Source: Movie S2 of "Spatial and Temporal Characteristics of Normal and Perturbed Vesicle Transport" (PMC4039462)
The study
The authors grow primary neurons from the brains of third-instar Drosophila larvae, film fluorescently tagged vesicles and organelles moving in their neurites on day 1 and day 2 of culture, and test what lowering the motor proteins kinesin-1 or dynein does.

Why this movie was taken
It is part of the basic description of the cultures, made to assess the microtubules in long and short neurites. It shows a living neuron at day 2, with no motor mutation, expressing UAS-EB1-YFP under the neuronal driver APPL-GAL4. EB1 binds the plus ends of growing microtubules, so moving EB1-YFP spots report the direction of microtubule growth. Single greyscale panel (brighter = more YFP signal), inverted fluorescence microscope, 150 frames, 0.5 s per frame, about 75 s in all. No clock or scale bar; the paper gives 0.126 µm per pixel for its vesicle movies, and it is not certain that this applies here. No structures are labelled in the frames.

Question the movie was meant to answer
Does EB1-YFP move in the neurites of a day 2 neuron, and if so in which direction, towards or away from the cell body, in long and short neurites?

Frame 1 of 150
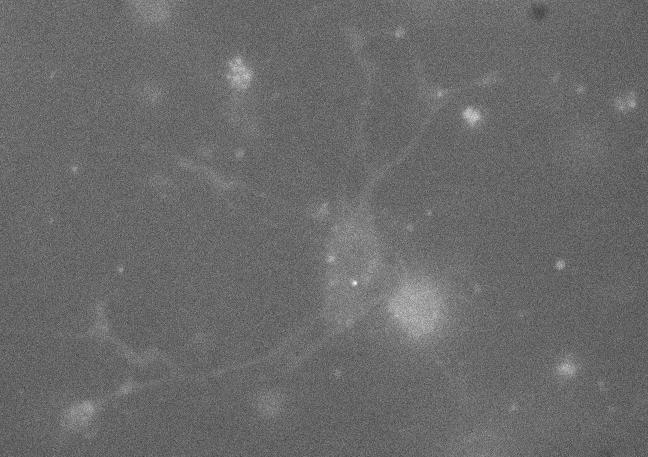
This cultured larval brain neuron keeps its neurites supplied and supported with microtubules, the tracks along which kinesin-1 walks toward plus ends and dynein toward minus ends. EB1 binds transiently to the freshly added, GTP-rich tubulin at a growing plus end and falls off as that lattice matures, so a growing tip should appear as a travelling EB1-YFP comet that vanishes when growth stops. Comets moving away from the cell body would mean plus-end-out microtubules. In other work, axons of cultured larval brain neurons are mixed through the first day and mostly plus-end-out by 48 h (PMC4739764), while Drosophila dendrites start mixed and become mostly minus-end-out over days (PMC3570434), so long and short neurites could differ here.

At the start, the neuron has an elongated cell body with two thin processes at one pole, one of them branching. At the other pole two close shafts lead toward a long neurite that branches far from the soma and ends in a broad swelling. Thinner processes also lie at the soma's sides. EB1-YFP fills soma and neurites weakly, as expected if most of it is soluble or exchanging quickly, and leaves a dark oval in the soma that is probably the nucleus. Puncta sit around that oval, one sharp and bright; a broader bright patch lies in the long neurite just before its terminal swelling. These could be plus ends, aggregates, organelles or autofluorescent granules. The large blurred body beside the soma has faint processes near it and is probably a second, out-of-focus cell. One frame cannot show growth or its direction.

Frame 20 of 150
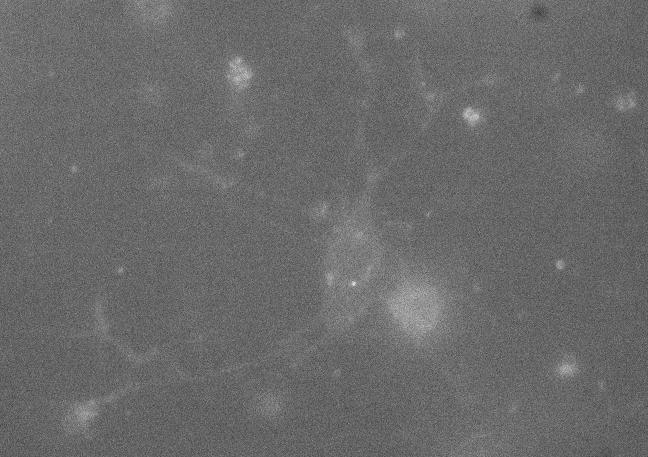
The long neurite moves EB1-YFP signal outward over these roughly 10 seconds, away from the cell body. The patch that lay before its terminal swelling travels steadily toward the swelling, about 2 µm at 0.2 µm/s (if 0.126 µm per pixel applies), leaving a dimmer, stationary thickening behind. Fly axons in other work have EB1 comets of about 0.17 µm/s (PMC6884004), so an outward-growing plus end, or several together, would explain it. The patch is broad, about 1.5 µm, so slow cargo or a moving bulge of cytoplasm remains possible. No other neurite shows a traceable comet; plus ends may be growing there too faintly against soluble EB1-YFP.

The sharpest soma punctum stays put and bright, unlike a growing plus end, and is probably an aggregate or an autofluorescent granule. The granule near the soma edge wavers, then hops about 2 µm toward the long-neurite pole within about 1 s while a dimmer neighbour stays still. It is caught part-way, so one particle probably moved; that is far faster than typical comets and fits a motor-carried organelle.

The branching neurite shifts sideways at its branch point and its shaft nearly disappears, leaving a brighter swelling near its base. It is probably flexing partly out of focus, with bleaching contributing, since other neurites fade too; this is not evidence of microtubule loss.

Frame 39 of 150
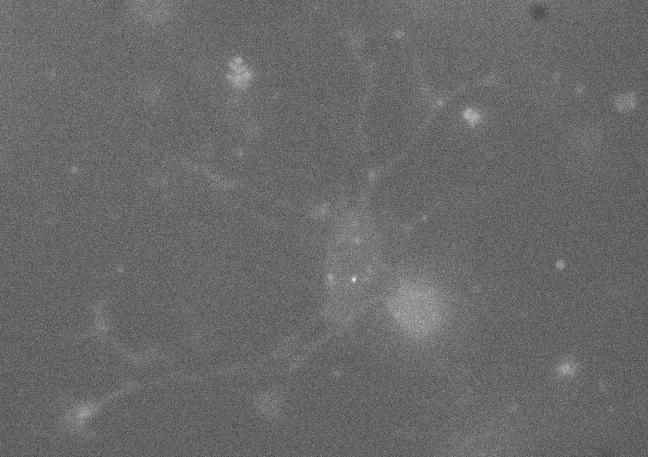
The long neurite's outward-moving EB1-YFP signal reaches the terminal swelling in these roughly 10 seconds. It covers another 1.5 µm or so, thins as it nears the neck of the swelling and merges by about 18 s, just as part of the swelling brightens. That is a total of nearly 4 µm in one direction (if the scale applies). The course suits outward plus-end growth, but it has lasted longer than the roughly 7 s mean comet lifetime reported in fly axons (PMC6884004), so successive plus ends or delivered cargo are as plausible as one comet.

The branching neurite swings sideways instead. Its branch point and a punctum there shift together by a little over 1 µm, mostly across the line of the shaft, so this punctum is probably cargo, an aggregate or a local thickening carried by the bending process. Motor forces on its microtubules, actomyosin pull at its tips or currents in the medium could each bend it. The shaft reappears between soma and branch point, which supports the earlier reading of flexing through focus and makes bleaching an unlikely cause of its near-disappearance.

In the soma, the sharp punctum stays bright and only jostles, with excursions of about half a micrometre toward the branching-neurite pole, again suggesting a granule or aggregate. A spot on a short thin process beside the soma hops almost 1 µm inward, too abruptly for a growing plus end.

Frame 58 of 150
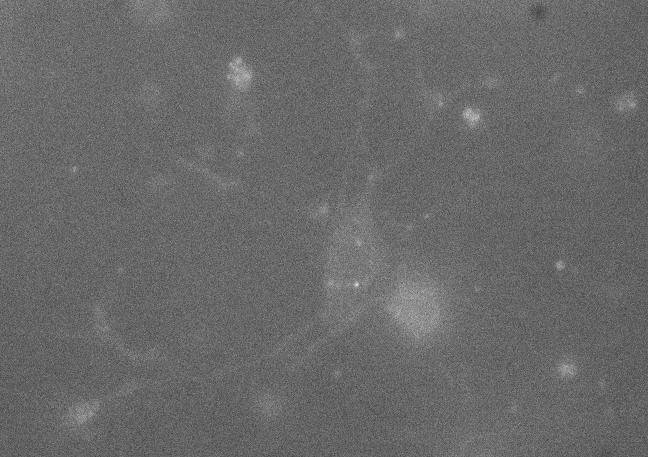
The soma's granules move separately in this interval rather than flowing together. The sharp punctum begins displaced toward the branching-neurite pole and drifts back about 0.7 µm (if the scale applies), which returns it to where it lay at the start of the movie. The spot higher in the soma hardly moves. The soma-edge granule hops back about 1 µm at around 20 s, recovers within a couple of seconds, and in the last few seconds slides slowly toward the long-neurite pole. Some of these speeds overlap those of EB1 comets, but particles that go both ways, pause and keep their brightness fit tethered or motor-pulled granules better. Particles away from the cell hold still, so this is not stage drift.

The branching neurite has largely stopped swinging: its branch point stays put while its shaft fades late, again probably through focus.

The long neurite shows no second outward run that I can follow after the one that merged with its terminal swelling. One run gives a direction for that moment, not the polarity of the whole microtubule array.

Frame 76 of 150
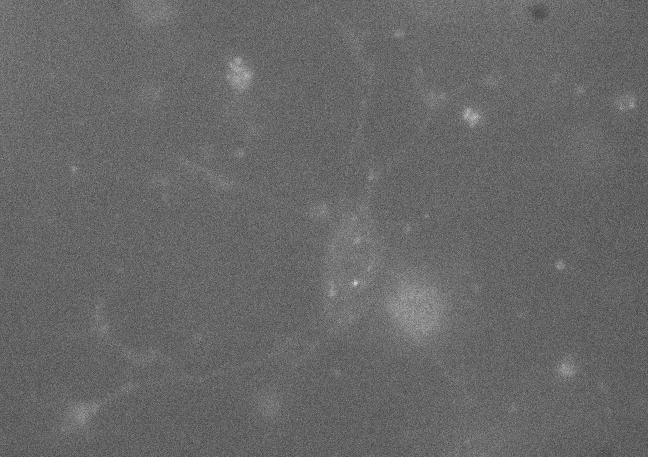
The soma-edge granule makes another directed run toward the long-neurite pole while its neighbours stay in place. It advances about 1.4 µm in the first 1.5 seconds (if the scale applies), passing a dimmer granule that does not move, and then holds. At nearly 1 µm/s this exceeds typical EB1 comet speeds and fits a short motor-driven organelle run; its intermediate positions make two spots alternating in focus less likely. The sharp punctum and the spot higher in the soma only jostle by about half a micrometre or less, so no flow of the whole cytoplasm is needed.

The branching neurite carries two spots at its junction, a brighter one and a fainter one about 1 µm further out. Late in the interval the brighter spot fades while the fainter one stays visible, so the junction has probably tilted partly out of focus. The spot need not have lost EB1. Neither spot travels along the neurite as a comet should.

The long neurite shows no new travelling signal, so the evidence for outward growth is still the single early run.

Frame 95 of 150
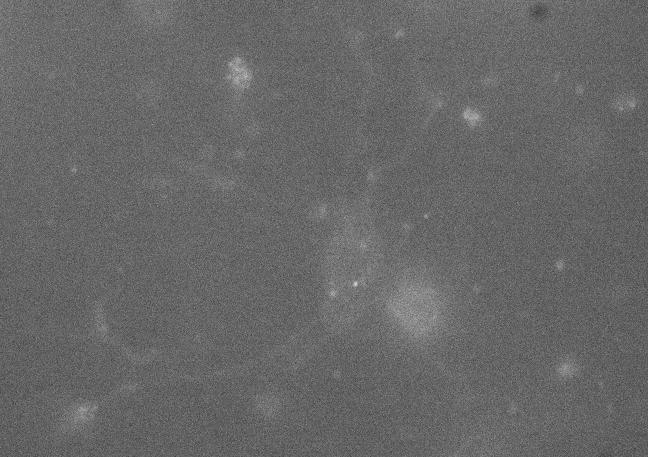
The soma moves its granules independently of one another instead of shifting as a whole. The spot higher in the soma holds for about 4 seconds, then steps roughly 0.8 µm (if the scale applies) toward the long-neurite pole and to one side, mostly within a couple of seconds. The sharp punctum stays put, so bulk flow or deformation is unlikely. The moving spot's speed overlaps that of EB1 comets, but it kept its signal while stalled, which a plus end should not do. Brief motor transport or local cytoplasmic movement of an organelle or aggregate fits better.

At the soma edge, the bright granule darts outward by about half a micrometre and back over roughly 3 seconds, while the dimmer one beside it stays still. A reversing particle suits an organelle held by a tether or by opposing motors, not a growing plus end.

The branching neurite's junction spot comes back into view without net travel, consistent with flexing through focus. No new comet can be followed along any neurite.

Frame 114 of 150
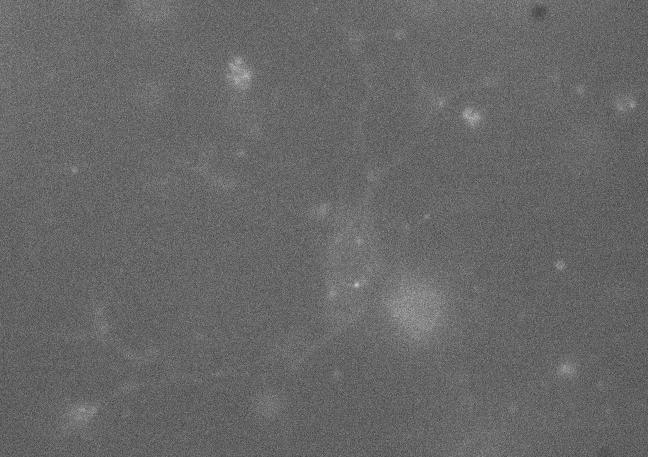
The neuron's soma granules jostle around fixed positions rather than travelling. The spot higher in the soma moves about half a micrometre sideways within the first 1.5 s (if the scale applies), then wavers by a few tenths of a micrometre, and ends slightly back toward the branching-neurite pole. It therefore partly undoes its earlier step. A growing plus end cannot run backwards along its microtubule, and shrinking ends normally lose EB1, so this supports an organelle or aggregate that is tethered or pulled briefly both ways. Opposing motors or active cytoplasmic jostling could each do that.

The sharp punctum stays essentially in place and bright, while the soma-edge spot holds its position but blurs, probably from a small change in depth.

The branching neurite has nearly stopped swinging: its branch-point punctum and basal swelling hold position as the shaft comes and goes. The lack of net travel along the neurite again argues against these being comets. The long neurite shows no new travelling signal either, so its early outward run remains the only directional evidence.

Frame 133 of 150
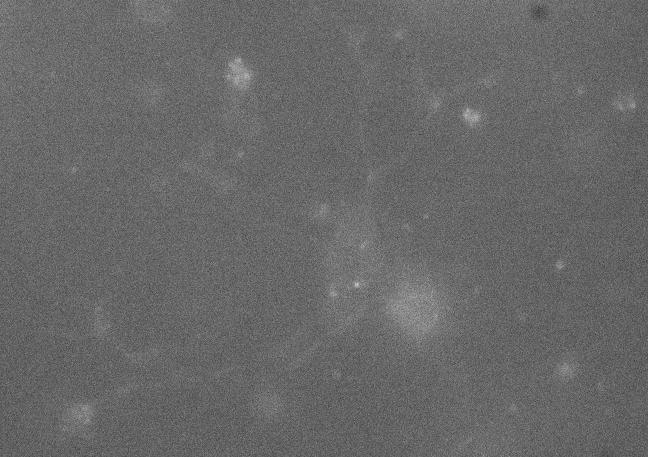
The branching neurite resumes a slow bend, while the soma's granules go nowhere in particular. Its branch point and punctum shift together by a little under 1 µm over roughly 8 seconds (if the scale applies), then blur. This displacement has a component toward the soma at about 0.1 µm/s, slow but not impossible for an inward-growing plus end. However, the punctum stays at the junction rather than leaving it, so the neurite is more likely carrying it. The swelling at the neurite's base barely moves, so the bend is local.

In the soma, the higher spot wanders by less than about a micrometre and repeatedly lengthens, once along the soma and once across it. It may be two neighbouring granules or a reorienting organelle, and the single-particle steps I described earlier are therefore less secure. The sharp punctum remains fixed and bright, continuing to favour an aggregate or granule. No new comet can be followed in the long neurite, and no neurite yet shows convincing inward growth.

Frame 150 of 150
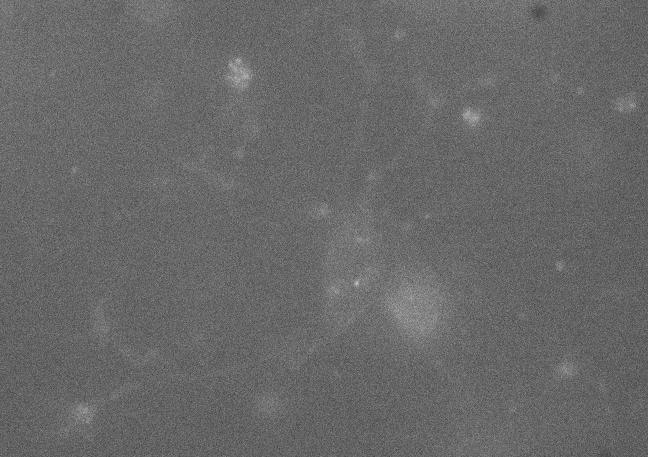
The neuron ends the movie with its soma granules still jostling. The spot higher in the soma fades briefly midway, then ends almost 1 µm nearer the branching-neurite pole (if the scale applies). Its roughly 0.1 µm/s would suit a slow comet, but it earlier moved the opposite way, so a tethered organelle or a cluster pulled both ways remains likelier. The sharp punctum has stayed compact and bright for about 75 s, far longer than a comet stays in one place, favouring a granule or aggregate. The soma-edge spot only wavers and blurs.

The branching neurite's basal swelling holds its place and its branch-point punctum fades with little further travel, so the earlier bend has hardly continued. The long neurite's terminal swelling is still there, narrower in outline than at the start, with no new spot travelling into it.

The polarity question therefore has a partial answer. The long neurite moved EB1-YFP outward once, early on, at a comet-like speed, which favours some plus-end-out growth without proving it. The short neurites gave no readable direction. Further growth is not excluded: comets dimmer than the neurites' own diffuse EB1-YFP would be lost in the noise.

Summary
Microtubules carry cargo along this larval brain neuron's neurites, with kinesin-1 moving toward plus ends and dynein toward minus ends. EB1-YFP should mark growing plus ends as brief travelling comets. Here it fills the soma and neurites faintly, probably as a mostly soluble pool. One directed movement stands out: in the first 18 s or so, a patch of EB1-YFP signal travels outward along the distal long neurite, nearly 4 µm at about 0.2 µm/s (if the scale applies), and merges with the terminal swelling.

The soma's bright puncta, which ring the probable nucleus, behaved more like granules or aggregates. The soma-edge granule moved toward the long-neurite pole in two main bouts, a hop of about 2 µm near 7 s and a run at around 29 s, with short reversals. The higher soma spot moved both ways, and the sharp punctum stayed within about a micrometre of its starting place for 75 s. They did not move as one. The branching neurite swung during the first 20 s, then mostly held still and bent slightly again around 60 s, carrying its branch-point punctum. Its shaft faded and returned, so it probably flexed through focus. Overall dimming, probably bleaching, took a third or more of the signal even from still particles and made late comets harder to detect. Clear neurite extension or retraction was not evident.

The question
Yes for the long neurite, with caution: EB1-YFP signal moves away from the cell body (frames 1 to about 37), at a steady speed close to that of EB1 comets in other fly axons, about 0.17 µm/s (PMC6884004). Outward movement would mean plus-end-out microtubules, as expected of cultured larval neurons at 48 h, whose axons are mixed on day 1 and mostly plus-end-out by then (PMC4739764). But the signal is about 1.5 µm broad and lasts longer than a typical comet, so several plus ends together, slow cargo or a bulge of cytoplasm could also produce it. One run cannot give the proportion of outward and inward growth. In the short neurites no spot could be followed toward or away from the soma; the branch-point punctum moves with its neurite. This is a failure to detect comets, not evidence that microtubules are static, since spots dimmer than the neurites' own diffuse signal would be missed.

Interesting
1. The long neurite's outward run ends at its terminal swelling, part of which brightens as it arrives. Plus ends may be growing into the terminal, or cargo may be delivered there. I am confident of the movement and its direction, not of its identity. EB1 imaged together with a membrane and an organelle marker, with low-dose nocodazole to stop plus-end growth and with kinesin-1 knockdown, would separate these.

2. The soma-edge granule ends about 4 µm nearer the long-neurite pole (if the scale applies), passing a dimmer granule that does not move. It was probably transported and then anchored. Confidence is moderate. Fast z-stacks with lysosome and mitochondrial markers, with and without motor knockdown, would test this.

3. The branching neurite bends repeatedly while a swelling at its base, indistinct in frame 1 but clear from about 7 s, hardly moves. Its branch region may be poorly attached and pulled by motors or actomyosin, with the swelling as a held varicosity or organelle cluster that focus revealed. I am fairly confident of the bending, but not its cause. An adhesion marker, separate inhibition of myosin and dynein, and control of medium flow would help.

